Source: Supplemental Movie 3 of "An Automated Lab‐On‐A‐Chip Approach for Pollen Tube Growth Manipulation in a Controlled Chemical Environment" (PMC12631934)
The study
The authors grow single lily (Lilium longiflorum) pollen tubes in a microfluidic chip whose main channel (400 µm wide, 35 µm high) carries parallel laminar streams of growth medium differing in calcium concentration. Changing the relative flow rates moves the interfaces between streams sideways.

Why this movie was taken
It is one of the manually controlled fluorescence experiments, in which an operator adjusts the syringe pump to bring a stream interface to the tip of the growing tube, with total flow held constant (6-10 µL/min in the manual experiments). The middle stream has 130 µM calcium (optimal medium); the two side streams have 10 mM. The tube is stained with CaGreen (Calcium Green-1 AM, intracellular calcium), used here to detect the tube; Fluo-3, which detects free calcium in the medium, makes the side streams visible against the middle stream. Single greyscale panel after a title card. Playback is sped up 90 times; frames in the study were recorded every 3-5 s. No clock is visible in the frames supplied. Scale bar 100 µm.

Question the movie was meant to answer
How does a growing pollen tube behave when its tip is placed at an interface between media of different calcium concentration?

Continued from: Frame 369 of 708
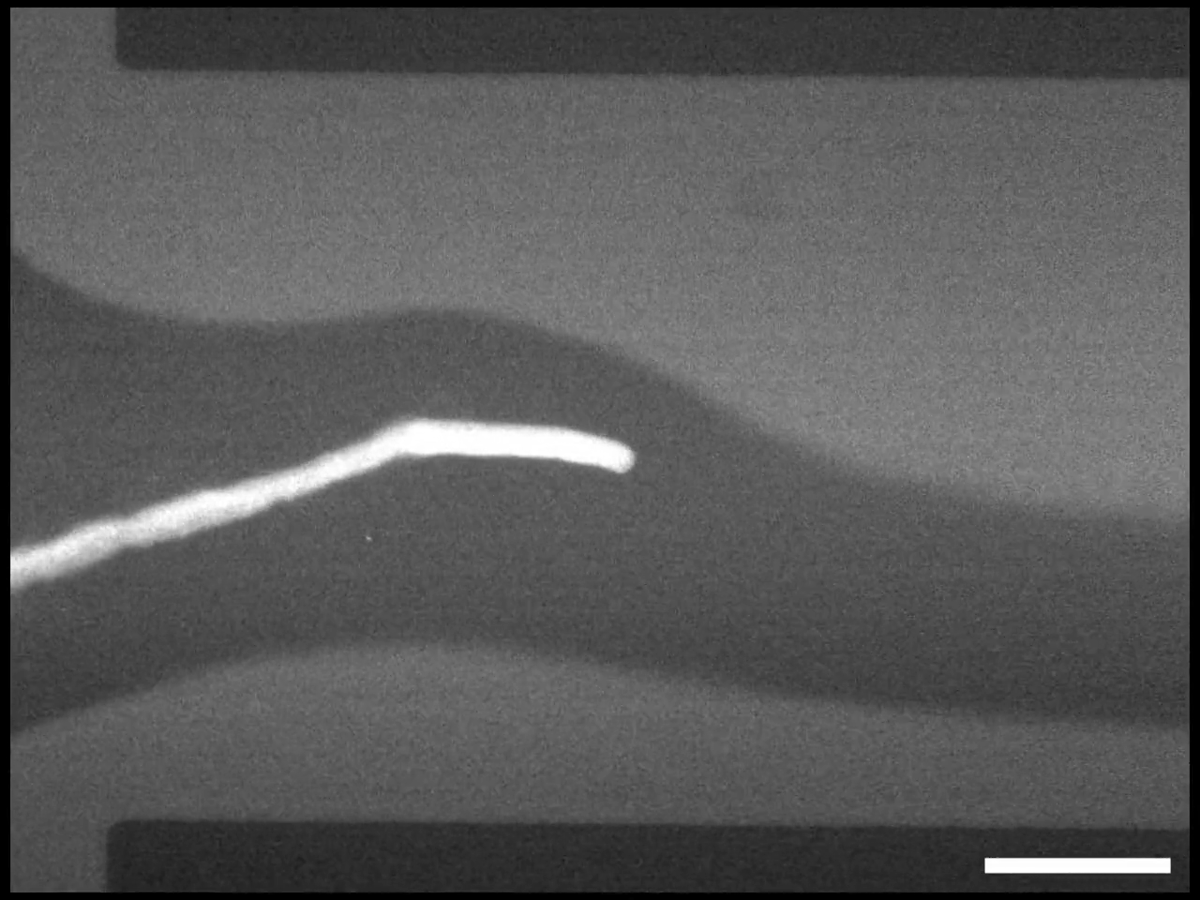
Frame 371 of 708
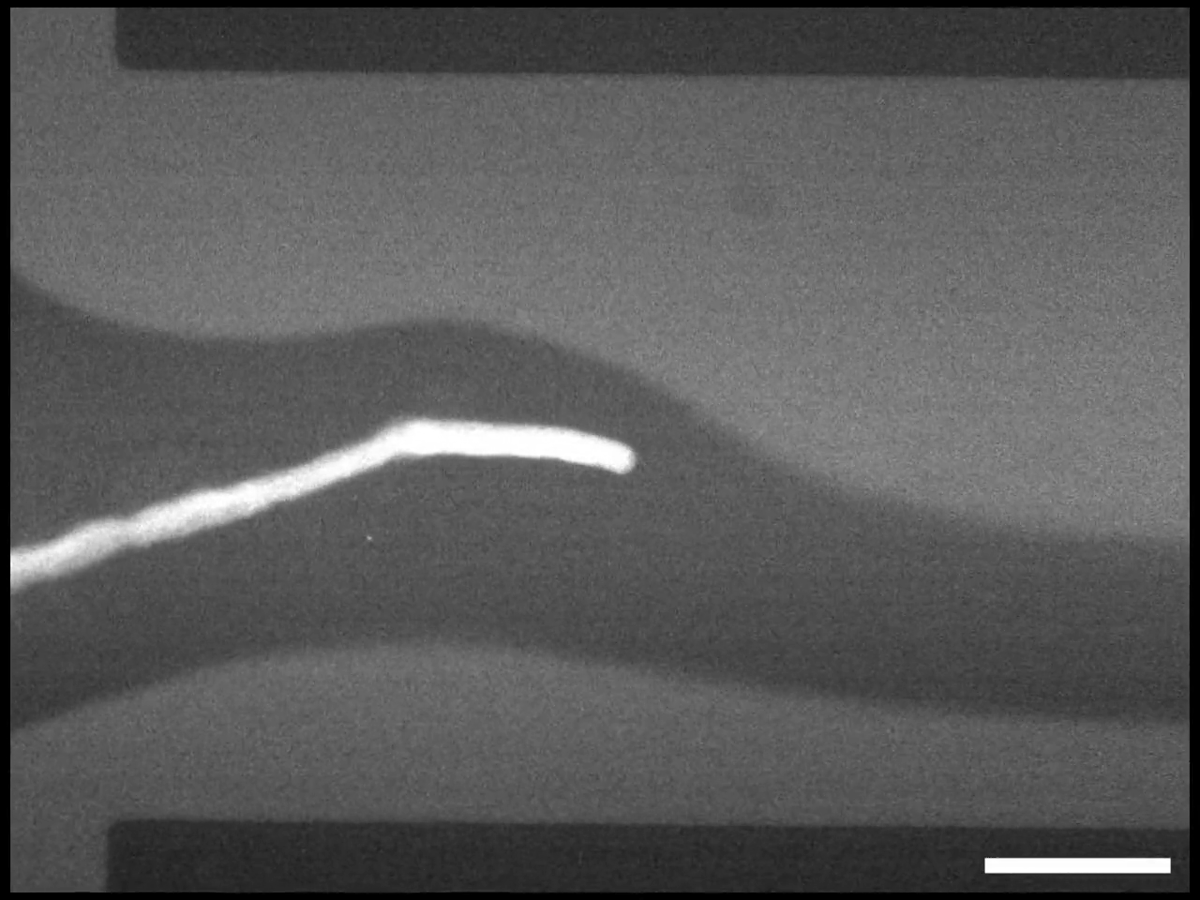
The pollen tube has not visibly responded yet; its surroundings are changing faster than it can grow. Within a few seconds the nearer 10 mM stream advances by about 10 µm both upstream and downstream of the tip, while the far boundary hardly moves. The optimal stream is therefore squeezed from one side, as expected if the operator raises that side's inflow at the middle stream's expense. The boundary shifts less, about 6 µm, opposite the older bend, probably because the tube's body diverts flow there.

The dome is still in 130 µM medium, but its margin from the sloping Fluo-3 boundary shrinks from about 40 to 35 µm. That still exceeds the distance calcium should diffuse sideways in passing, so the apex has probably sensed little. The shank, kink and heading hold still, giving no sign of passive deflection, and any tip advance is too small to measure. If the stream keeps advancing, one flank of the apex will meet high calcium first.

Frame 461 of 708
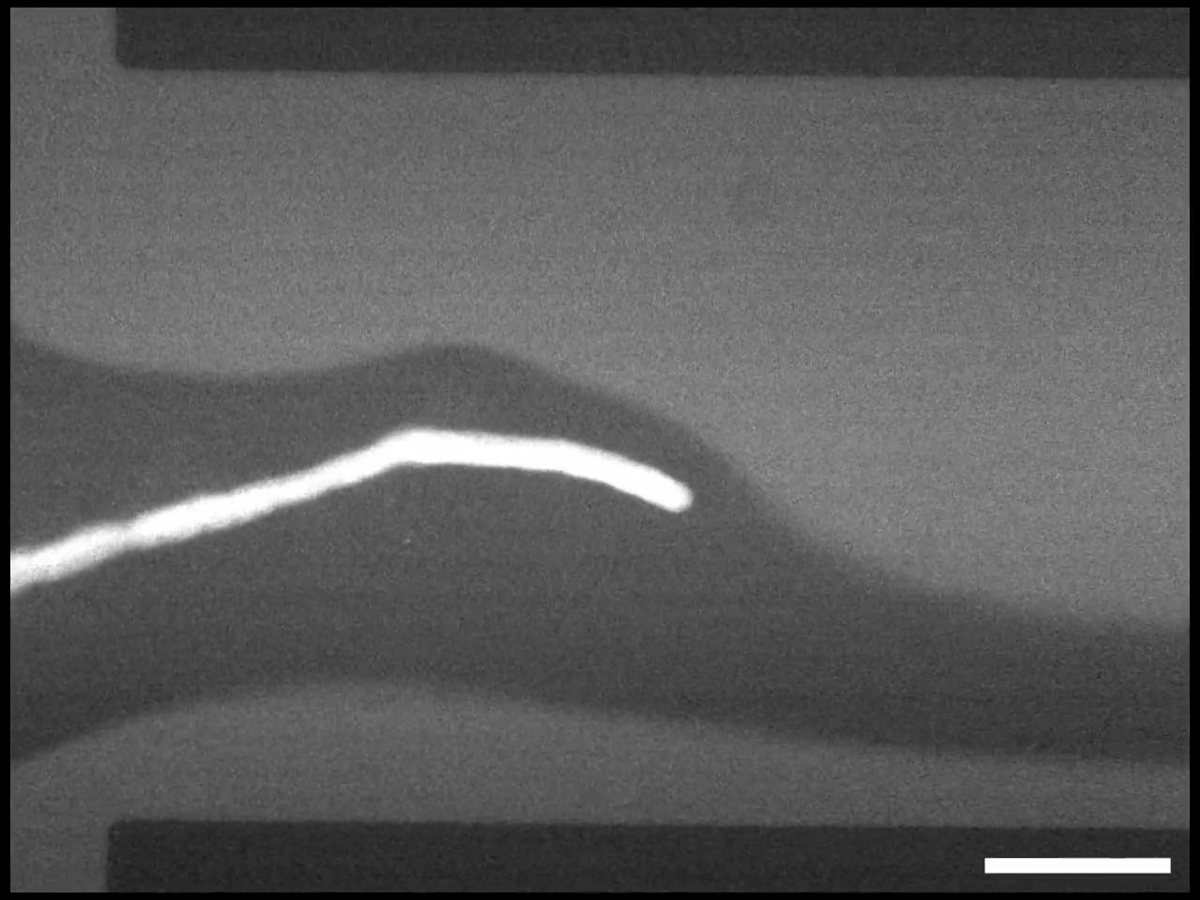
The pollen tube keeps steering away from the nearer 10 mM stream. It adds about 32 µm, roughly 4.5-7 µm/min, and the newest wall points about 10° further off than at the start of the interval. The curve accumulates along freshly built wall while the older bend drifts only about 4 µm and the whole new segment tilts 1-2°, so most of this is growth. Secretion has probably stayed slightly biased to the far flank.

Most of this curve forms while the boundary is still around 35 µm away, again arguing against contact with high calcium as the trigger. Flow following the sloping interface could be nudging the soft apex, though intrinsic wandering remains possible.

Late in the interval both boundaries jump the same way, the nearer one most strongly downstream, presumably an operator adjustment. The dome's margin drops to about 25 µm, and the boundary now slopes close across its path. High calcium has still probably not reached the apex, but it is closer than at any earlier point.

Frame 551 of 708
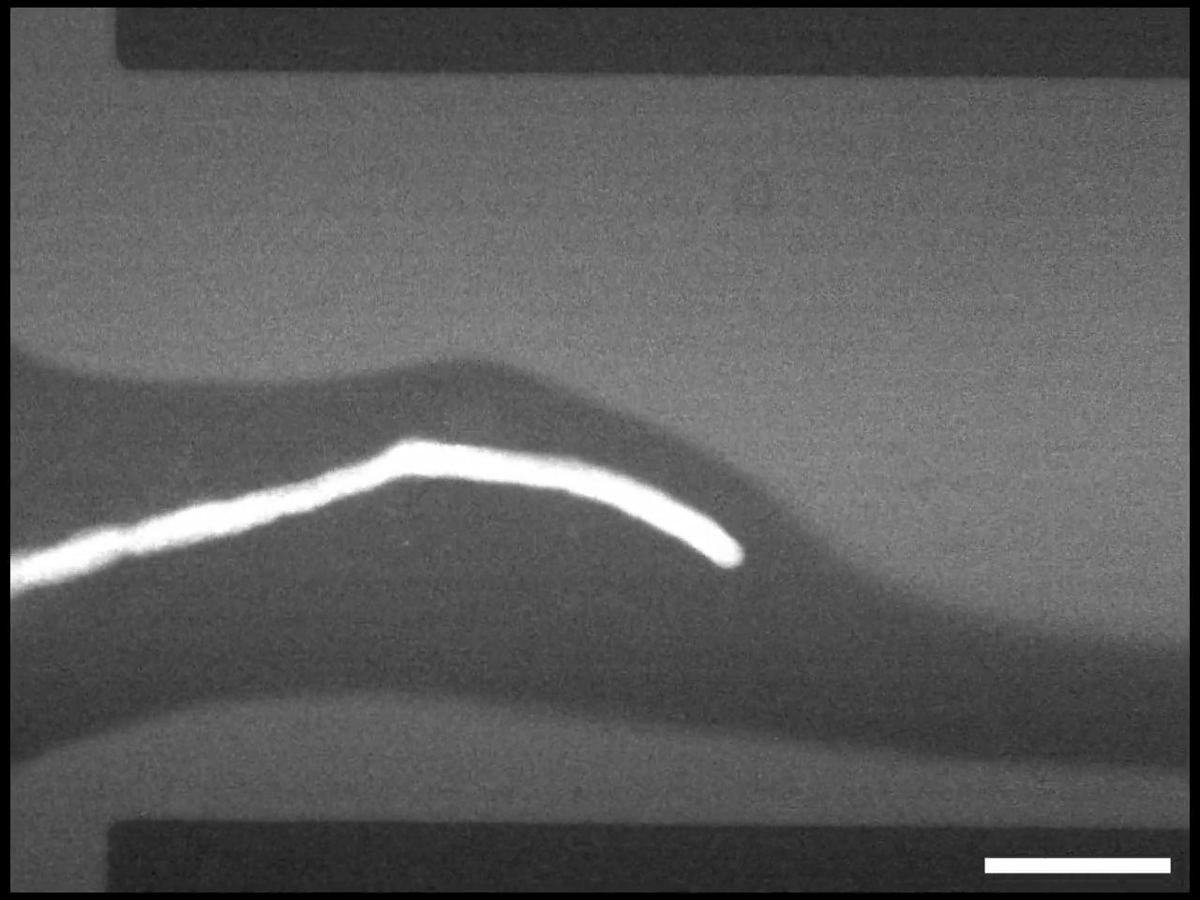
The pollen tube goes on building a smooth curve away from the nearer 10 mM stream. It adds about 33 µm at a nearly even pace, roughly 4.5-7.5 µm/min if frames are 3-5 s apart, so turning still carries no clear growth cost. The tip first holds its heading for over a third of the interval, although the boundary is then at its closest, and afterwards curves steadily until the newest wall points about 12° further away. About 3° of that is probably passive tilt, because the older bend drifts about 6 µm the same way; the rest fits secretion biased to the far flank.

Both interfaces also drift that way on the upstream side, and the nearer one's bulge follows the tip. The dome's margin therefore widens slightly, from about 25 to 30 µm, and the apex probably stays in 130 µM medium.

The apex now runs nearly parallel to the adjacent boundary. In laminar flow, that interface traces local flow, so drag guiding the soft tip remains plausible, but the tube itself also shapes that flow. Avoidance of high calcium is still not demonstrated.

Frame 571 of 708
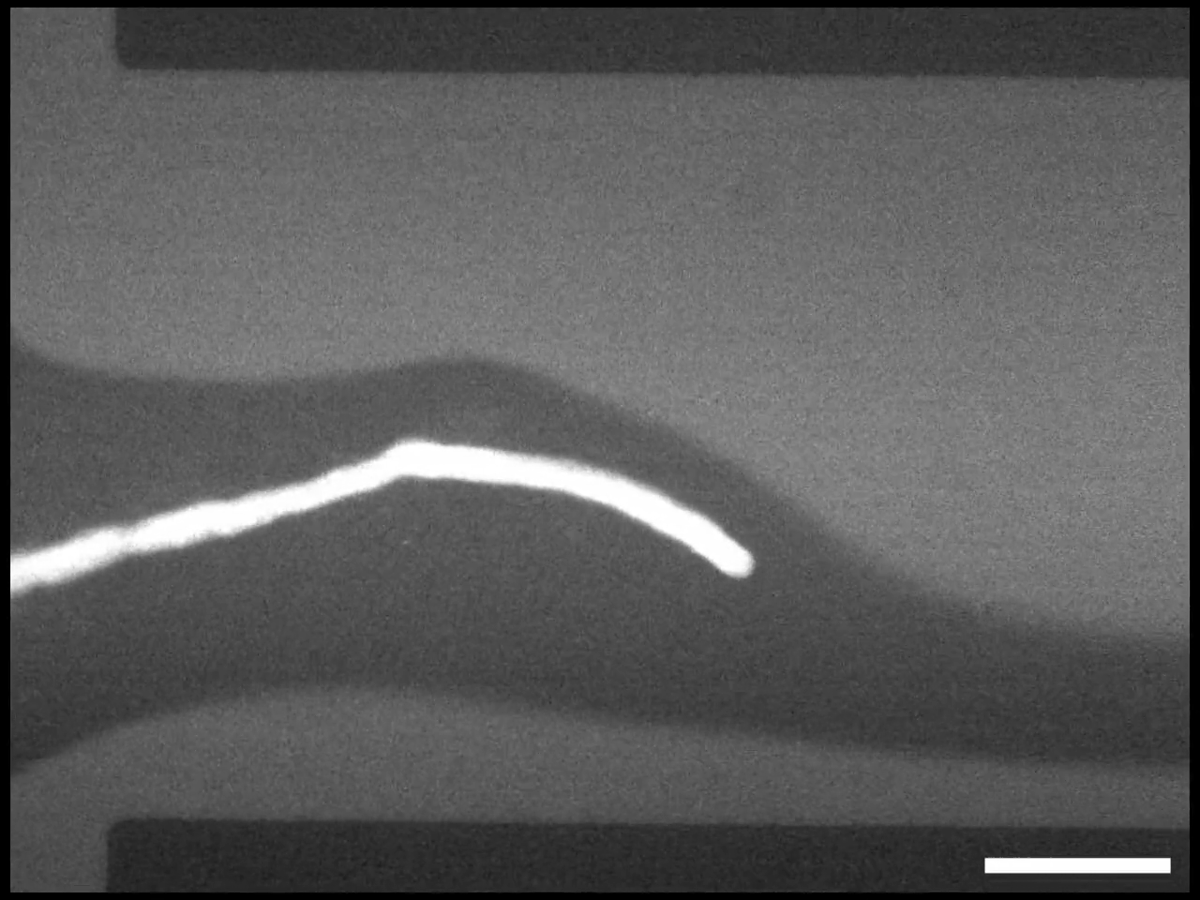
The pollen tube continues tip growth with no sign of stalling. The dome advances about 7-8 µm, or roughly 4.5-7.5 µm/min if frames are 3-5 s apart, while the older bend stays essentially in place. The new position therefore reflects added wall rather than a swing of the shank. The newest few micrometres hold the heading already reached, away from the nearer 10 mM stream, without measurably steepening it. The secretory bias may have eased, but so short an addition cannot show whether steering has stopped.

The interfaces move only a few micrometres at most, so the chemical field stays nearly steady. The apex remains roughly 30 µm from the Fluo-3 boundary and probably still in 130 µM medium. Growth persists without a new interface jump, so nothing in the surroundings forces a change of course. The cell's response to actual high-calcium contact is still untested.

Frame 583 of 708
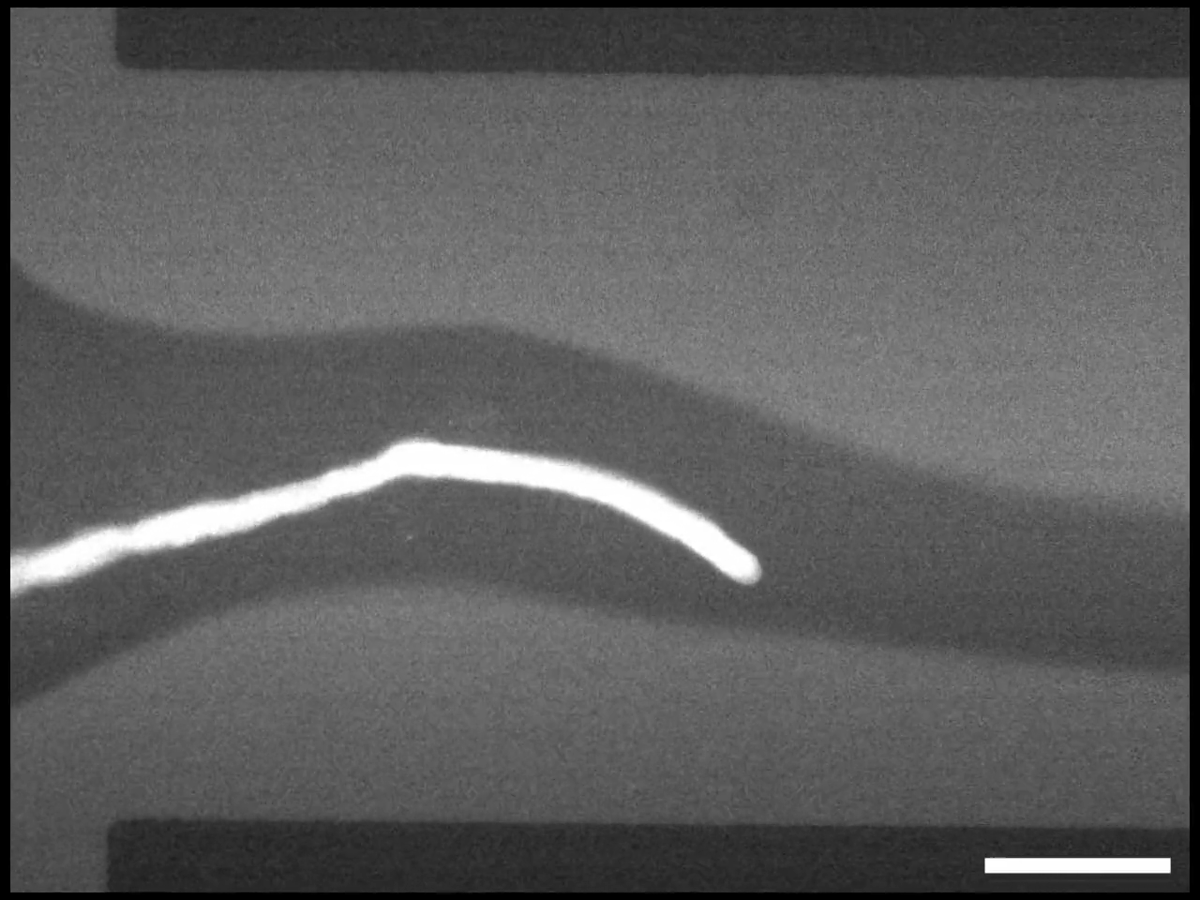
The pollen tube keeps growing along the same curve while the operator, presumably, puts the opposite 10 mM stream in its path. The dome adds about 4-5 µm, so its rate remains roughly 4-7.5 µm/min, and the older shank and bend stay still. With total flow constant, shifting the interfaces should move the chemistry across largely unchanged streamlines, which would explain why the cell is not deflected.

The far boundary first jumps inward by about 45 µm, creeps a few more and then holds about 25 µm from the apical flank. The formerly nearer boundary recedes more gradually, leaving about 70 µm of margin, so the optimal stream is briefly narrowed downstream before it widens again.

The dome probably still lies in 130 µM medium, but the curve built away from one side now aims it obliquely at the other. If secretion keeps this heading, contact lies about 50 µm ahead; turning along the channel would avoid or delay it.

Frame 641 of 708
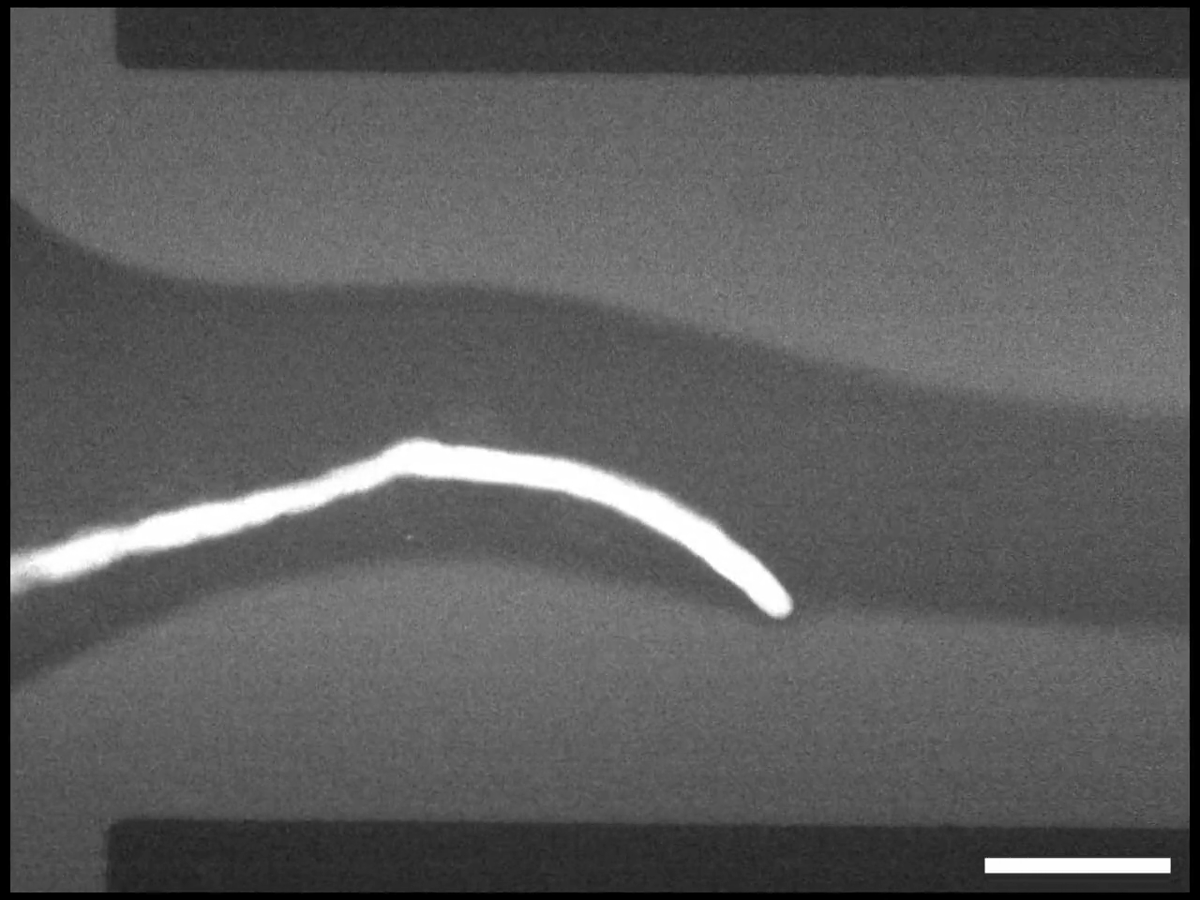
The pollen tube brings its apex to the opposite 10 mM boundary and continues to elongate, the closest approach so far to the intended test. The dome adds about 25 µm at a nearly even pace, roughly 5-9 µm/min if frames are 3-5 s apart. Meanwhile, that boundary advances about 18 µm, mostly in one early shift, then holds as the tip grows up to it. The other 10 mM stream recedes by 40-50 µm downstream.

The leading flank now touches the Fluo-3 edge, at roughly half the side stream's signal, while the other flank remains in 130 µM medium. The apex therefore probably has a calcium difference across it. It shows no visible stall, burst or turning back, though the contact is only just established.

The newest wall bends about 10° further toward this stream, while the older bend stays still. This curve predates contact, so it isn't evidence of attraction to calcium. The tip also now crosses the local flow, whose boundary lies nearly along the channel; this weakens my flow-guidance idea and favours a persistent internal secretory bias.

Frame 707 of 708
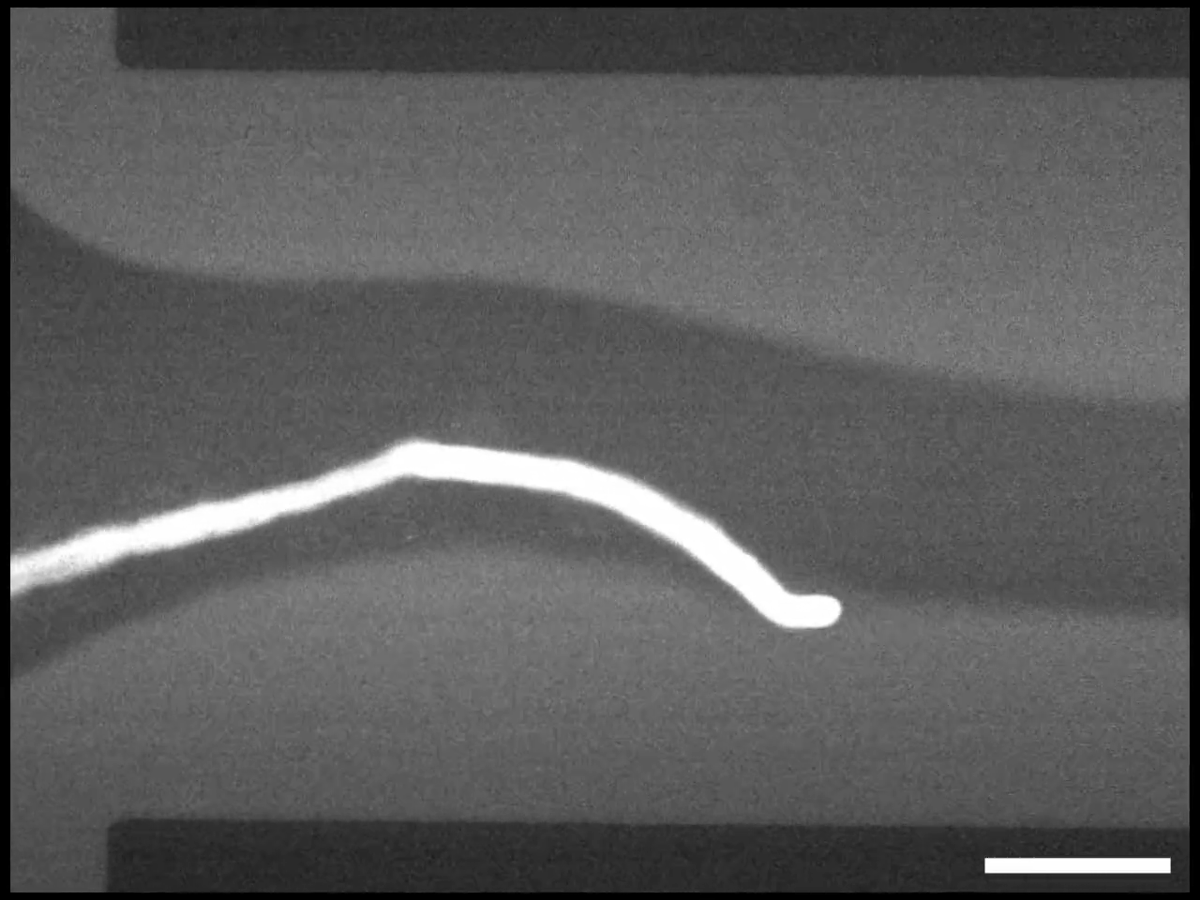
The pollen tube answers contact with the 10 mM stream by turning rather than stalling. Within its first 5-10 µm of growth here the apex rounds slightly, then emerges about 45° off its old axis, away from the high-calcium side, and runs straight along the interface. The older bend and curved shank stay put, so this sharp kink is new wall. The cell adds about 27 µm at an even 5-8 µm/min, with no visible arrest or burst.

The 10 mM stream also advances several micrometres early on. One flank of the new segment now lies in it, while the other faces optimal medium.

Secretion has probably shifted toward the low-calcium flank, ending the internal bias I called persistent. High calcium may stiffen pectin on the exposed side, or uneven influx may move the secretory zone; Calcium Green-1 is too saturated to tell. The timing makes this the best evidence for avoidance, but the new heading also follows the flow, so drag on the soft apex remains possible from a single turn.

